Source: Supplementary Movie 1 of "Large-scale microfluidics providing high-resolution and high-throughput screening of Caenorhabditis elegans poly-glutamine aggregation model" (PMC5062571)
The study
The authors build a 96-well microfluidic chip, with automated imaging and image analysis, to hold and image many populations of living adult C. elegans for drug screening. Each well feeds 40 parallel trapping channels that taper in width and height; worms are driven by pressure switched on and off, then held under constant pressure.

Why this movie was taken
It demonstrates operation of the chip. A title card reads "C. elegans loading & immobilization in 40 parallel channels"; later frames are fluorescence fields labelled by well and field of view (e.g. "Well # B12, field of view # 2"). Worms in the study are day 3 adults carrying YFP fused to a poly-glutamine stretch (24 or 35 repeats) in body wall muscle; yellow is presumably this YFP, diffuse when soluble and punctate when aggregated. Strain and treatment per well are not stated. In the paper, fluorescence fields are about 1.5 × 1.5 mm, covering 10 channels 150 µm apart. Playback timing is unknown.

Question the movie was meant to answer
How do worms move and position themselves in the channels during pressure loading, and what do they look like when imaged there?

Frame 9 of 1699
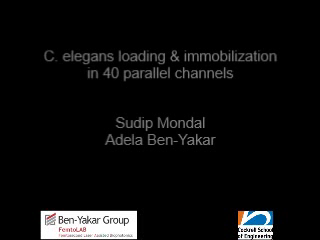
The system is the day 3 adult C. elegans, a worm roughly a millimetre long whose shape comes from internal fluid pressure held in by an elastic cuticle. Four strips of body wall muscle run along its length, and dorsal and ventral strips contract in alternation to throw the body into the bends that drive swimming and crawling. That flexible, pressurised build should let a worm be pushed into a tapering channel until its girth fills the cross-section, where the walls leave its muscles little room to bend it. In the study, those same muscles carry YFP fused to 24 or 35 glutamines. From other work, longer repeats are more prone to misfold, and aggregation rises with age as protein quality control declines, so soluble protein should fill the muscle diffusely while aggregates gather into bright puncta. Holding the animals straight and still is what makes those puncta countable.

The movie will first test how living, probably struggling worms sort themselves into 40 channels under pulsed pressure, then how their muscles look once held. This opening frame is only a title card announcing loading and immobilization; no animal is visible, so posture, movement and aggregation state are all still unknown.

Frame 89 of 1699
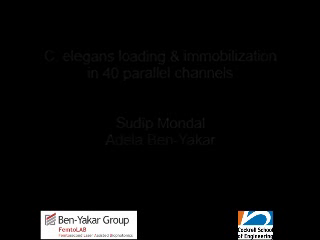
No worm has appeared yet: the title card only brightens and then fades out, so this interval says nothing about how the animals move, seat themselves or carry their poly-glutamine YFP, and the earlier expectations stand untested.

When the animals do appear, the useful thing to separate will be passive transport from the worm's own behaviour. A worm carried by flow should advance when pressure is on and stall when it is off, whereas one driven by its body wall muscles should keep bending, or even back up, between pulses. In other work, touch to the head makes C. elegans reverse and touch to the tail makes it move forward, so contact with the channel walls could probably provoke such struggling. Poly-glutamine aggregation in muscle is also linked to weaker movement in other studies, so a limp worm would not by itself prove good trapping.

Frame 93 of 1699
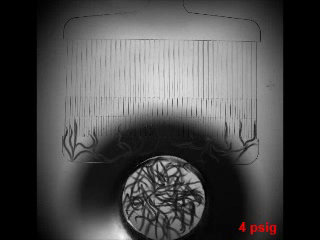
The first worms are already inside the chip before the push has visibly taken hold. The label reads 4 psig, but most of the population is still tangled in the inlet well and the tangle does not thin. A small vanguard lies in the gallery below the channels, and several animals at its outer edges have pushed one body end into the wide channel mouths. Their free ends still curve across the gallery, so the walls restrain only the inserted part and the body wall muscles can bend the rest. The narrower stretches look empty: the fine lines there keep their positions and are channel walls.

Within a few frames the gallery worms change posture and the tangle rearranges, while the inserted ends gain no measurable depth. With no net transport, this bending is probably the animals' own swimming; an earlier, unseen flow or their own movement could have brought the vanguard here. A still-wide entrance would let a worm slide in, or perhaps back out, before its girth meets resistance. The shadow around the inlet hides the central entrances, so apparent crowding at the edges may be misleading.

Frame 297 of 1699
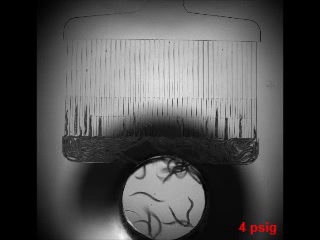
The worms respond to the pressure cycle as a jammed, springy crowd. Under the first 4 psig push, most leave the inlet well and pack the gallery, folded against one another, while only a few enter channels. At 0 psig the packing loosens and many return to the well's gallery side, then the next push clears the well and repacks the gallery. My expectation that worms would simply stall between pulses was too simple. Elastic recoil of their pressurised, bent bodies, swimming and backflow could all contribute to the retreat.

Loosening probably frees worms lying across the channel mouths to re-approach end-on: more occupy the channels at one edge after the second push. Several at the other edge hold roughly the same depth through the release, suggesting wall friction or a snug fit, but the outermost worm there backs almost completely out. Entry is therefore still reversible, and visible worms remain in the wider part of the taper.

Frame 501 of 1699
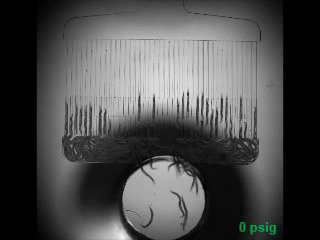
The worms are now moving from reversible entry to retention. After another release and push, many more channels are occupied, and several animals lie wholly inside, with open channel between their trailing ends and the crowded gallery. Their leading ends reach or just cross the start of the next, narrower stretch. At the 150 µm channel spacing, these bodies are about 1 mm long, consistent with single adults.

When pressure falls, the gallery crowd again unfolds and spills back into the well, yet most inserted worms keep their depth. Release therefore acts rather like a ratchet: jammed animals can reorient, while those in the taper are probably held by friction as cuticle and internal pressure press against the walls. Weak backflow through occupied channels could also contribute.

Deeper worms look straighter, whereas several shallower ones remain wavy, so their girth does not yet fill the channel and body wall muscles can still bend them. This is confinement, not full immobilization.

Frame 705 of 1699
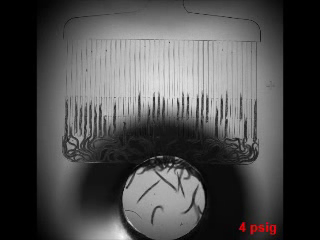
The trapping channels are now sorting worms by how firmly they are seated. A full push nearly empties the inlet well and packs the gallery, and more animals appear in the central channels. The following release again unfolds the crowd and lets worms back into the well, and although the label has returned to 4 psig, the gallery has not yet repacked.

Most inserted worms keep their depth through each release, but a few shallow, wavy ones slip back or leave. Depth alone does not guarantee a hold: the deepest worm, right of centre, backs out by about 0.4 mm in the first release, returns during the push and slips about 0.2 mm in the second. It is probably slender, so it travels far but touches the walls too lightly to resist backflow, recoil or its own bending. The ratchet I described therefore selects for fit rather than depth.

Most other deep leading ends still cluster around the start of the narrower stretch, despite another push. Body girth probably meets a size limit there that 4 psig in short pulses does not overcome. Behind one seated worm, a second body appears to be queued, so occupancy may not always mean one animal per channel.

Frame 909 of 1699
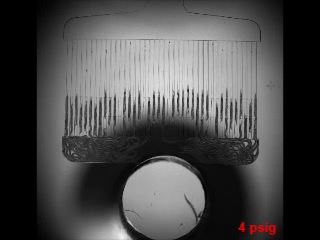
Trapping is approaching saturation: another push and release, and now a further push, leave most of the 40 channels holding a worm. Channels that were empty or only shallowly occupied, notably left of centre, now contain animals whose leading ends lie just past the start of the narrower stretch. Most worms already seated there gain little, typically about 0.06 mm over this interval, so depth probably depends mainly on each body's girth. That limit yields slowly, because a few animals slide several times farther. The deepest worm, right of centre, also advances, but it is largely regaining depth it lost in the last release.

A seated worm probably also plugs its channel, diverting flow and later animals toward open neighbours. That would help explain how the gaps fill while a surplus crowd still folds into the gallery.

During release, deep worms mostly hold while loose animals spill back into the well, as before. Wavy bodies behind several seated worms strengthen the case for queuing, and they still have room to bend.

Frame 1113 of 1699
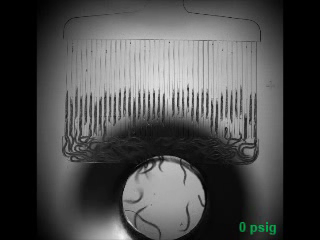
The worms have nearly filled the array, and repeated loading is still improving their fit. After another release and push, previously unfilled channels left of centre and toward the right now hold animals, although one central channel still looks empty. Several leading ends, including some near the left edge, sit farther into the narrower stretch, while others have barely moved. Girth sets the limit, but a soft, pressurised body probably slides or deforms past it in steps.

One dark, straight worm near the right edge stays well short of its neighbours. It may be unusually wide, folded or obstructed, so a straight body alone does not prove full seating.

A few worms remain in the inlet well under 4 psig and keep changing posture, probably swimming where plugged channels have weakened the flow. At 0 psig the surplus loosens again and some re-enter the well, while seated worms hold. Queued bodies, one with its free end hooked, still have room to bend.

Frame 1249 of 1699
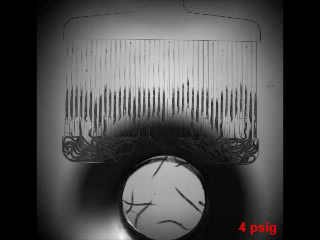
Continued cycling is converting late, poorly placed worms into seated ones. During the release, many surplus animals spill back into the inlet well; the next push clears most of them and packs the gallery corners again. The short, dark body near the right edge stays put through most of this push, then resolves: a narrower body slides ahead out of the dark stretch, about 0.8 mm deeper, and a wavy body is left behind it. The two ends lie too far apart to be one unfolded worm. The jam was therefore probably two bodies wedged side by side, freed when one slipped ahead, rather than one unusually wide animal.

Near the left edge, bodies have slid clear of the gallery, including one in a channel whose worm had repeatedly entered and backed out. Two animals right of centre reach deeper. Others barely move, consistent with stepwise slipping limited by each worm's girth and wall friction. One central channel still looks empty.

The few worms left in the well keep changing posture despite 4 psig, so they remain mobile, probably because plugged channels leave little flow to carry them. Queued bodies are still bent, whereas the seated worms are nearly straight.

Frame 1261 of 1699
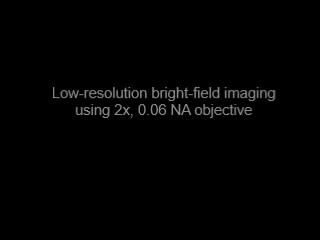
No worm is visible in this interval: the loading sequence cuts to a title card for low-resolution bright-field imaging, so whether the seated animals hold still remains untested. The last view left nearly every channel occupied by a mostly straight body while 4 psig was still applied, but that shows confinement rather than stillness, and the next worms may not be the same animals.

Bright-field contrast comes from how the body absorbs and scatters light, so the coming images can report occupancy, posture and seating depth, but not whether poly-glutamine YFP is soluble or aggregated. At 0.06 NA, detail finer than roughly 5 to 6 µm will blur, so the pharynx might just be recognisable and show which way each worm faces, something the loading views left unresolved. Stillness would need the same worms to keep their outlines across successive frames, and even then small internal movements such as pharyngeal pumping could go unseen.

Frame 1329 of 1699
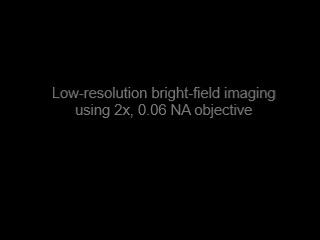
No worm is visible in this interval: the bright-field title card only brightens and fades, so it adds no evidence about whether the seated animals stay still, and the cut leaves unknown how long they were held before the next view.

One more body feature may help read the coming images. Day 3 adult hermaphrodites usually carry a row of eggs in the uterus, which makes the midbody the widest and, with the gut granules, one of the more light-scattering regions. If girth sets where a worm stops, as the loading phase suggested, the midbody probably makes the tightest wall contact, while the tapered head and tail keep some slack. Residual movement would then be expected mainly at the ends, although the narrowing channel could also pin the leading end.

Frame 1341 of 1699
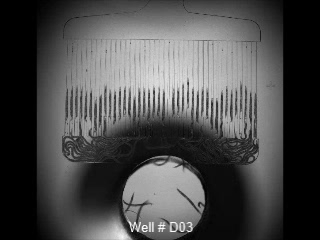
Well D03 shows that the seated worms hold their places while free ones keep moving. This is the population just loaded: 39 channels carry the same bodies at the same depths and outlines, the channel just right of centre is still empty, and the gallery is folded almost as before. Seated bodies have shifted by less than about 10 µm since the last loading view, whereas worms in the inlet have changed posture and position. The flow walls and girth therefore restrain trunks that would otherwise probably bend. The time between the two views is unknown and the change in the well is small, so this is short-term stillness only.

Against the 150 µm channel spacing, the dark bodies span roughly 0.9 to 1.1 mm whether seated deep or shallow. The deepest, right of centre, is therefore probably slimmer or more compressed, rather than a much shorter animal.

The trunks are dark and grainy, probably from gut granules and eggs, and fade toward thinner trailing ends. The pharynx is not recognisable, because each picture element covers about 30 µm, so head direction remains unresolved. Wavy bodies behind some seated worms look like followers. The packing suggests that pressure is still on, though none is labelled here.

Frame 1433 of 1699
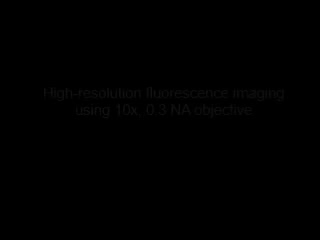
No worm is visible at the end of this interval: well D03, shown as one unchanging picture, has given way to a title card for 10x, 0.3 NA fluorescence imaging. A held picture adds nothing further about stillness, and the next animals may come from another well.

The readout now shifts from whole-body packing to protein state within body wall muscle. Soluble poly-glutamine YFP should fill the muscle strips smoothly, whereas aggregates should concentrate it into puncta with dimmer muscle around them. This objective should separate spots roughly 1 µm apart, but a worm is several times thicker than its depth of focus, so puncta in muscle strips nearer or farther away may blur or overlap. In other studies, photobleaching showed that YFP in such foci exchanges poorly (PMC7038566), which still images cannot test. A bright spot alone will therefore only suggest aggregation, and folded or compressed muscle could imitate it.

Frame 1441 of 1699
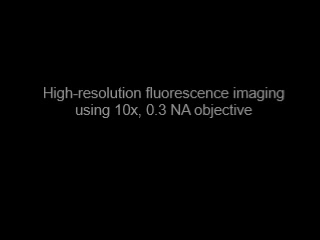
No worm is visible in this interval: the fluorescence title card only brightens, so muscle protein state remains untested.

One more feature of the anatomy may help when the animals appear. The 95 body wall muscle cells form two dorsal and two ventral strips, so YFP should trace the muscle rather than fill the whole worm evenly. A worm lying on its side would probably show its signal concentrated toward the dorsal and ventral edges, with a dimmer gut and gonad between, whereas a rolled worm would bring a strip nearer the midline. Such rolling could change which puncta are in focus or overlap without any change in aggregation. In other studies, Q24 stays largely soluble in young adults while Q35 forms foci as they age, so smooth strips would fit the shorter repeat, but would not identify it, because treatment could also suppress aggregation.

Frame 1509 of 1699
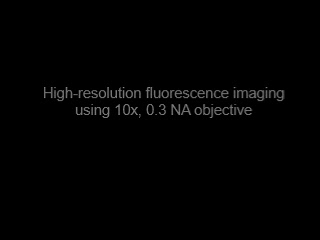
No worm is visible in this interval: the fluorescence title card brightens and then fades, so the state of the poly-glutamine YFP in the muscle remains untested.

Variation between neighbouring worms should be worth watching when they appear. Body wall muscle cells no longer divide in the adult, so aggregates cannot be diluted by division and probably build up cell by cell. In other studies, even genetically identical Q35 animals of the same age differ in how many foci they carry, which is one reason to image many worms per well. Neighbours with unequal puncta would therefore not require different treatments. If aggregates draw in soluble protein, a heavily punctate cell should also lose some of its diffuse signal, which would help separate real aggregation from muscle that is simply folded or expressing more YFP.

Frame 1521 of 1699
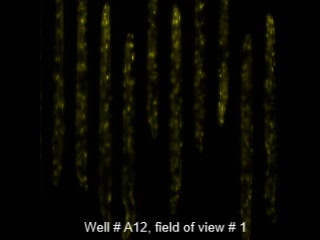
The body wall muscles in well A12 hold much of their poly-glutamine YFP in discrete bright spots, the first sign here of aggregation. Nearly straight bodies fill ten neighbouring channels, with spots scattered along most of them and dimmer muscle between, as expected if foci have drawn in soluble protein. At about 6 µm per picture element, close foci merge, so one spot may hold several. This resembles Q35 more than Q24 in other studies, but cannot identify the strain or treatment.

Aggregation is probably uneven within a worm: several tapered ends glow smoothly while their trunks are speckled, although higher expression or overlapping muscle strips could also brighten an end. One body, third from one edge, has a bright segment beyond a dim gap, so it may face the opposite way or be two animals.

Two continuous bodies measure about 1.3 mm against the channel spacing, so my bright-field estimate of about 1 mm probably missed translucent ends, unless these are worms queued end to end. One view cannot test stillness.

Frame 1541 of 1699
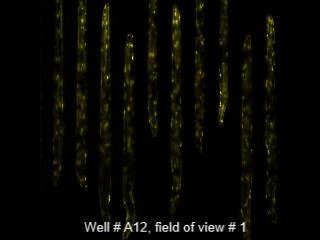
The trapped worms and their muscle aggregates did not visibly change. Every body keeps its outline and depth, and the larger poly-glutamine YFP spots keep their places. The finer spots that emerge do so across all ten animals together, so they reflect a sharper picture, probably from refocusing or video refinement, rather than new aggregation, which in other studies develops over hours to days. Because this may be one held image, the unchanged outlines still do not prove that the worms were motionless.

The added detail corrects my earlier view that some tapered ends glow smoothly: the brightest ones contain thin lengthwise streaks with small puncta among them. The streaks probably follow the elongated muscle cells or their aligned contractile bundles, with soluble YFP between them. Those ends may therefore hold a mix of soluble and aggregated protein, while the trunks show larger, more separate foci. Part of that difference could also come from depth, since trunk muscle lying out of focus would blur small puncta together.

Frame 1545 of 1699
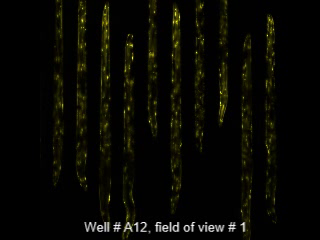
The trapped worms and their poly-glutamine foci again show no visible change: outlines, seating depths and the larger puncta keep their places. Fine detail sharpens in all ten animals together, which points to the picture resolving rather than new aggregation. Even the curved end of the fourth body from one edge, which seems to have room to bend, holds its shape, but a single held image would look the same, so stillness remains unproven.

The clearer view softens my contrast between streaky ends and trunks with large foci, because several trunks now also show small puncta, many along the body edges. Those edge rows probably mark muscle strips seen from the side, while blurrier spots between them may lie in muscle above or below focus. Small and large foci therefore probably coexist along much of each worm.

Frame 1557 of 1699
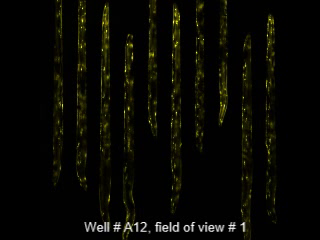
The worms remain in place while different layers of their body wall muscle come into view. Puncta along one edge of the sixth and ninth bodies sharpen, while broader spots in the first two trunks fade. In the eighth, spots near the bend become clearer as some streaks at its tip lose definition. Because neighbouring features change in opposite ways without the outlines shifting, the focal plane is probably moving through the four muscle strips, rather than poly-glutamine aggregates forming or dissolving.

This corrects my suggestion of one held image that was simply resolving: these are probably successive focal planes. If so, the unchanged outlines and steady positions of persistent puncta support stillness at this finer scale, at least over a short stack. Even the curved fourth body holds its bend, so its muscles made no visible bend against the channel. Counting foci in one plane would miss those in deeper or shallower muscle.

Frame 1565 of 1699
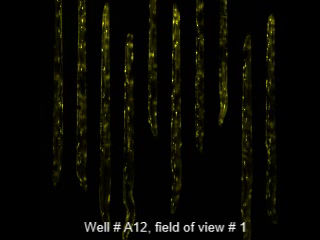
The worms still hold their posture while the focal plane probably moves further through their body wall muscle. The lengthwise streaks and small puncta at the slender end of the eighth body soften into a smoother glow, and the fine spots at the near end of the tenth also blur, yet many edge puncta in the sixth and ninth trunks stay crisp. Photobleaching or loss of aggregates should not blur some ends while sparing neighbouring trunks. More likely, a tapered end holds its muscle strips within a thinner slice of depth, so the plane leaves them while still crossing the thicker trunk.

The eighth end now looks almost diffuse although its streaks and puncta were clear moments ago, so a smooth glow in one plane is weak evidence for soluble poly-glutamine YFP. Even the loosely held bend of the fourth body keeps its curve, adding to the support for stillness over this short stack.

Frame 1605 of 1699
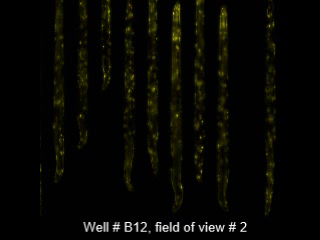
Well B12's trapped adults hold their trunks still while one tail-like end bends, so confinement does not stop all movement. As the focal plane probably crosses their muscle, trunk positions stay within about 1 µm, and most loosely held, curved ends stay put. The fourth body's trailing end, however, leans slightly one way and then swings to the other, moving its centre by about 11 µm and hooking its tip while its trunk stays fixed. Muscle near that thin end probably contracted where the body does not fill the channel.

Abundant muscle puncta show that heavy poly-glutamine aggregation is not peculiar to A12, though without strain or treatment the wells cannot be compared. Nine worms occupy the field and one channel is empty. Two continuous bodies again measure about 1.3 mm, favouring single adults over queued pairs. The third body's blurred tip sharpens into two converging lines around a darker core, as expected of muscle strips on opposite sides of a tapering end; later, crisp edge puncta soften as broader spots remain.

The blunter ends of the sixth and eighth bodies glow in smooth streaks like some ends in A12. They may be heads: in other work, head muscle of the standard laboratory background normally resists poly-glutamine aggregation (PMC7038566). That identity is a guess.

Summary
Worms reach their imaging positions through the interplay of pulsed flow, a soft pressurised body and a tapering channel. By frame 93 the first animals had inserted one end, before the push visibly acted. From about frame 110, each 4 psig push packed the gallery, and each release loosened the crowd and let some worms return to the well. From frame 501 most inserted worms kept their depth through release while loosely fitting ones slipped, so cycling acted like a ratchet that selects for fit. Even the deepest worm backed out by about 0.4 mm in one release. Seated worms typically crept about 0.06 mm deeper per interval. By frames 909–1249 occupied channels rose from about 36 to 39 of 40, a jam of probably two bodies resolved, and surplus worms queued behind.

Well D03 (frame 1341) showed the loaded animals in unchanged positions. In wells A12 (frames 1521–1565) and B12 (frame 1605), body wall muscle carried abundant poly-glutamine YFP puncta, probably aggregates. Puncta sharpened and blurred while trunks stayed fixed, which suggests successive focal planes rather than changing aggregation. Playback timing is unknown, so no rates can be given.

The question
The movie answers the question largely. Loading is clear in frames 93–1249: worms enter end-first, repeated release and push cycles fill the gaps, and seated bodies become nearly straight while followers stay wavy. Most leading ends stop near the start of the narrower stretch, probably limited by girth and wall friction. The same population is followed into bright-field: seated bodies moved less than about 10 µm between the last loading view and frame 1341 while free worms changed posture. In fluorescence, trunks stay fixed but one trailing end in B12 bends. All of this is short-term stillness, because durations are unknown. The fluorescence wells hold other animals, and strain and treatment are unstated, so wells cannot be compared.

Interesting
First, blunt, brightly glowing ends mostly lie on the deep side of the channels if the fields keep the loading orientation, while thin, curved ends trail; the eighth body in A12 appears reversed. Worms may enter head-first more often than tail-first. Confidence is low, because few animals are visible and heads are unconfirmed. A pharyngeal marker, with live and paralysed worms compared, would test this.

Second, those blunt ends combine a smooth, streaky glow with small puncta, whereas trunks show larger foci. Head muscle may aggregate less or express more YFP; in other work head muscle of the standard laboratory background normally resists poly-glutamine aggregation (PMC7038566). Recurrence in two wells gives moderate confidence in the pattern, but low confidence in the cause. Confocal stacks, a second muscle reporter and regional photobleaching would separate aggregation, expression and focus.

Third, the crowd spreads back into the well at each release. The retreat builds gradually and continues for several frames after the label returns to 4 psig, so instant elastic recoil alone is an unlikely cause; swimming, slow relaxation and backflow could all contribute, and the label may not mark the exact switch. Paralysed worms and tracer beads would separate these.

